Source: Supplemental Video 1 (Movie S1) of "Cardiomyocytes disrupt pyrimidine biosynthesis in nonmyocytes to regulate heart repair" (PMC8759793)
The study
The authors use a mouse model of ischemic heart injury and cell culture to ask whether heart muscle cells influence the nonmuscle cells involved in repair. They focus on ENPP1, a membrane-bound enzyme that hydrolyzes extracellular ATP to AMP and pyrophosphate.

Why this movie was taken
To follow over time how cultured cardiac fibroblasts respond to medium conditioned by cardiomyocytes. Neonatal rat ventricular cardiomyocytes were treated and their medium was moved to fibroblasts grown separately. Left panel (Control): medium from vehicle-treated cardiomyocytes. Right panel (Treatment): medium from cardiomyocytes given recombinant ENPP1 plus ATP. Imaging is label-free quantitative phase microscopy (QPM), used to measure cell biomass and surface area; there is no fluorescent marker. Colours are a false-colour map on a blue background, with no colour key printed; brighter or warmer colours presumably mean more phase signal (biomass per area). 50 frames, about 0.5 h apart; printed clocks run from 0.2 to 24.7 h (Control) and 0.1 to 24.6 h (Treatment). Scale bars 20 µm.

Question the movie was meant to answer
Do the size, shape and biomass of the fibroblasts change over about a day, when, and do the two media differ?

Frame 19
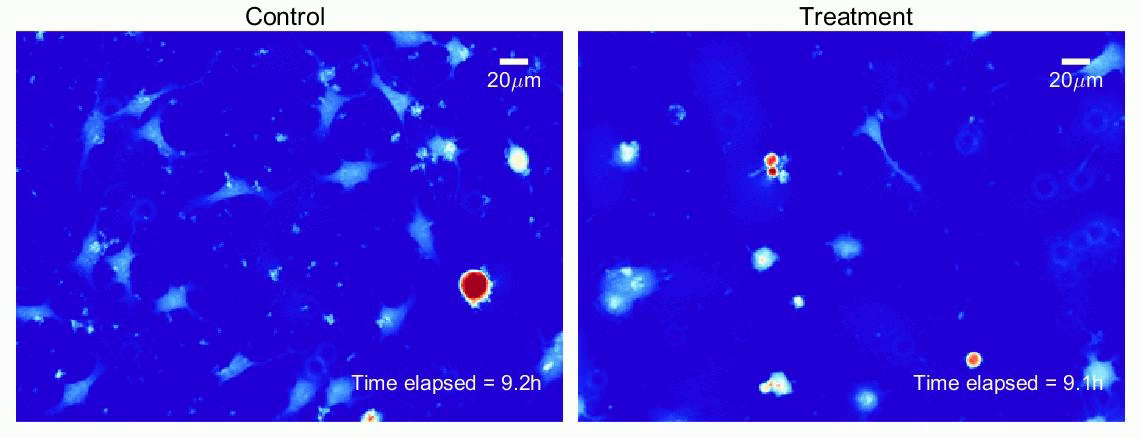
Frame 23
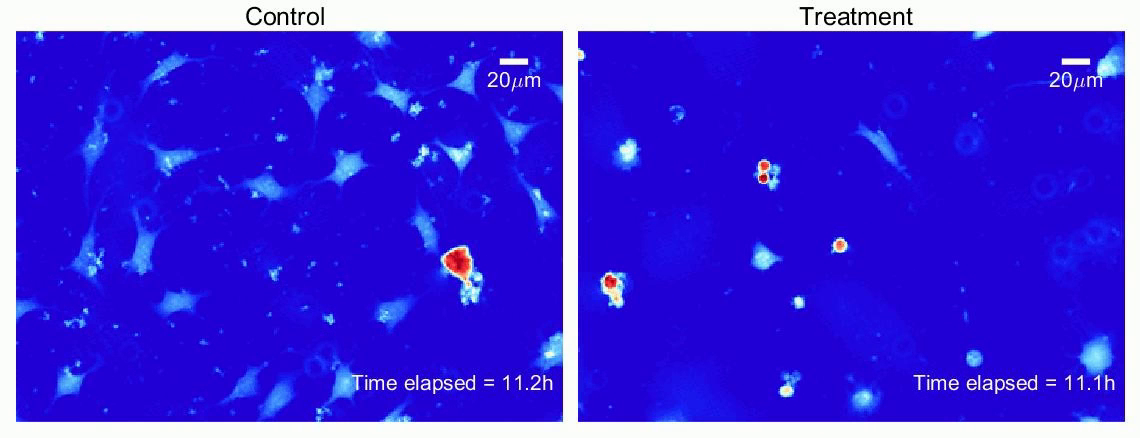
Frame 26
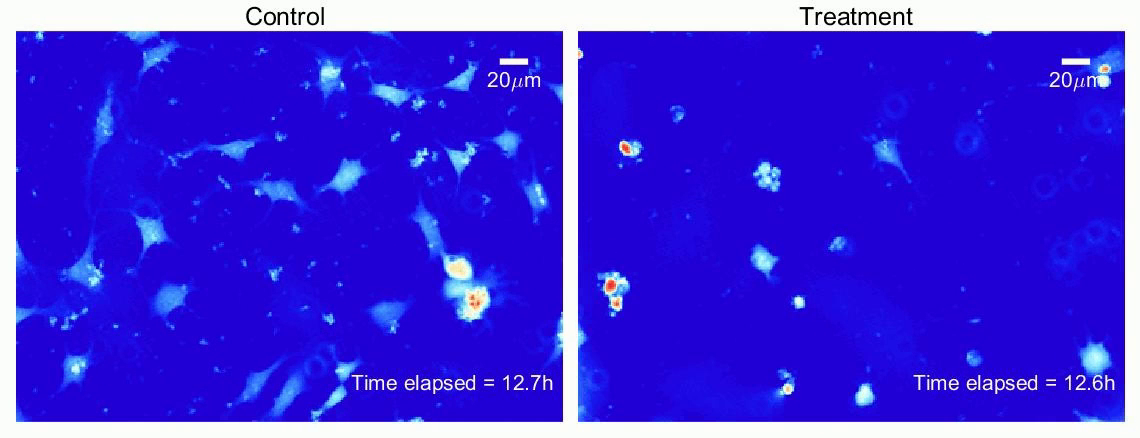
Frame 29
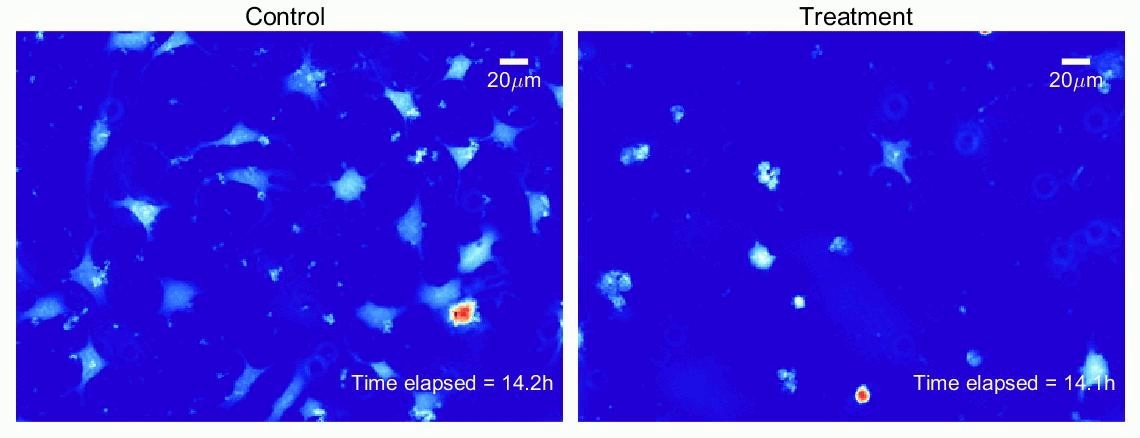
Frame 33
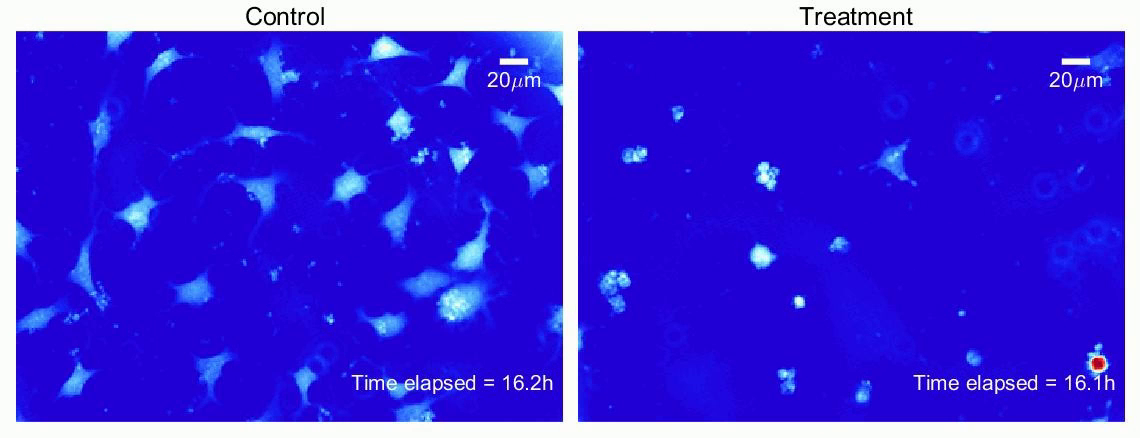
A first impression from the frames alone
A giant fibroblast stays rounded for an unusually long time, then resolves into three unequal cell-like bodies. Seen: the very broad control cell becomes a dense sphere at 9.2 h. It is lobed at 10.7 h, a single angular dense body at 11.2 h, and lobed again at 11.7 h. By 14-16 h there are three separate bodies: a dense-then-spreading upper one, a thin pale one and a clump-laden one. The other control cells seen dividing go from compact to two re-spreading daughters within about 1-1.5 h, whereas this one stays compact for about 2.5 h and seems to regress between lobed states. Established knowledge: polyploid cells with extra centrosomes can arrest at the spindle checkpoint and divide multipolarly, often giving inviable daughters. Inference: this may be a multipolar division, possibly with a partly reversed furrow, in a polyploid primary fibroblast. If common, mass-per-cell averages would be skewed by such giants.

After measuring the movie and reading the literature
Giant heart fibroblast splits into three unequal bodies
One outsized fibroblast in the control dish (1 of 1 such cell; 0 of 3 ordinary divisions did this) stayed rounded for about two and a half to three hours and separated into three unequal bodies, two of which spread and persisted while the third rounded again and probably died; a three-way division of a cell with extra chromosome sets is the likeliest reading, but no DNA or spindle was imaged.

What cannot be shown comes first. Nothing in this movie marks DNA, spindle or centrosomes, so neither polyploidy nor a multipolar spindle is tested. There is one such cell and no second movie.

What is seen is clear. In the control dish one fibroblast dwarfs the rest. It begins as a single smooth dome, gathers clumps over eight hours, then rounds into a sphere that saturates the colour scale at 9.2 h. While spread its phase signal is six to nine times the median and nearly three times that of two ordinary cells about to divide. In three of three ordinary divisions the cell is rounded in one frame, two bodies in the next and spreading within 0.5-1 h. The giant stays one main mass from 8.7 to 11.2 h, with a granular side lobe that appears and shrinks. At 11.2 h its core is Y-shaped; half an hour later there are three lobes, which become three bodies. Two spread and persist to the end. The clump-laden one spreads, re-rounds at 18.7 h, loses about half its signal and nearly freezes, which looks like death.

The best reading, about 70%, is multipolar division of a polyploid or multinucleate cell. No neighbour stands where the third body emerges, and two bodies survive. Against it, the mass balance is inconclusive: the three-body sum falls from 916 to 512 units and agrees with the parent (528-578) only late. Much of the apparent gain on rounding depends on threshold. Lobing is not specific, since two of two large treated cells followed also broke into lobes and died. A hidden second cell is the main rival. A reversed furrow is unsupported; the shrinking lobe could be a bleb.

Two parts of the first interpretation weaken. The cells are probably not primary: treated fibroblasts are described as immortalised with large T antigen, though the imaging section as read does not say. Large T disables p53 (established knowledge), and p53 loss raises multipolar division of tetraploid fibroblasts, so this would be unsurprising; that cause is untested here. And the paper's single-cell plots, Figure S2M-P, show no cell this large, so skewed averages are not supported.

The paper does not mention the event. Three-way division of fibroblasts is known, as is unequal multi-daughter division. What remains is one unreplicated example. The idea that debris doomed one daughter rests on a single case, and the texture measure supports it in only some frames.

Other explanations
1. Bipolar division plus a third cell hidden under or attached to the giant (about 15%). For: the bodies are very unequal, the granular part looks distinct from f20 on, and the giant is a soft dome. Against: no second outline in f1-17, and the pale body traces back to a dense lobe at f24. Needs a nuclear label; cannot be run.

2. Injury or apoptosis with blebbing (about 5% for the whole event). For: 2 of 2 large treated cells followed collapse into several dense lobes, and one rounds, relaxes and rounds again. Against: those lobes shrink and freeze, whereas 2 of 3 bodies here spread and persist. Death fits only the clump-laden body after 18.7 h.

3. Release of engulfed cells, or separation of a cluster or fused cell, without mitosis (about 8%). Not excluded without a DNA marker; the sphere and long hold favour mitosis but do not prove it.

4. Display artefact (under 2%). Clipping distorts mass, but three bodies are seen in every frame f24-f37, though they touch in several.

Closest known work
Nearest: PMC3208627 (opened), live imaging of tetraploid MEFs, 3T3 and others, including tripolar division. Same: three-way division of polyploid fibroblasts. Differs: polyploidy induced by cytochalasin B and known; not cardiac; no mass.

PMC4274116 (opened): quantitative phase mass partition in mouse L-cell fibroblasts; about 32 min rounded before and 26 min after division, about 10% asymmetry. Same method; its detector required two daughters.

PMC3382600 (opened): confinement raises divisions into three or more unequal daughters and lengthens mitosis. Same outcome; different cause.

PMC6721694 (opened): heat-induced multipolar divisions of polyploid cancer cells; cites spontaneous rates from below 0.5% to about 9.5% in cancer lines.

PMC3730083 (opened): proliferative tetraploid human fibroblasts; no tripolar case in the passages read.

PMC13325660 (search result only): spontaneous viable multipolar mitosis.

Left as new: one unlabelled phase record of a probable three-way division in a cardiac fibroblast, with 13 h of follow-up. No new principle.

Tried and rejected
Mass conservation: inconclusive. The three-body sum agrees with the parent only at f33-37; it was 916 at f24. The rise on rounding is 1.8x at threshold 0.15 but 1.06-1.4x at 0.06, so floor clipping explains a good part of it; my first draft wrongly said it could not.

Texture as a measure of debris inheritance: unequal at f27-29, near equal at f34-36, where the box also catches the edge of the narrow upper cell. The claim that one body took nearly all the debris is reduced to a visual one.

Furrow regression: the lobe loss at f23 is real (275 to 97 units) but identifies no furrow.

Third body as a neighbour: traced back, none seen.

First script for normal divisions failed, redone. Division C before rounding and frame 50 of division B were contaminated and not used, so the mass comparison rests on 2 divisions and the timing on 3.

Microns: not used; the scale bar (28 px = 20 µm) gives surprisingly small fibroblasts.

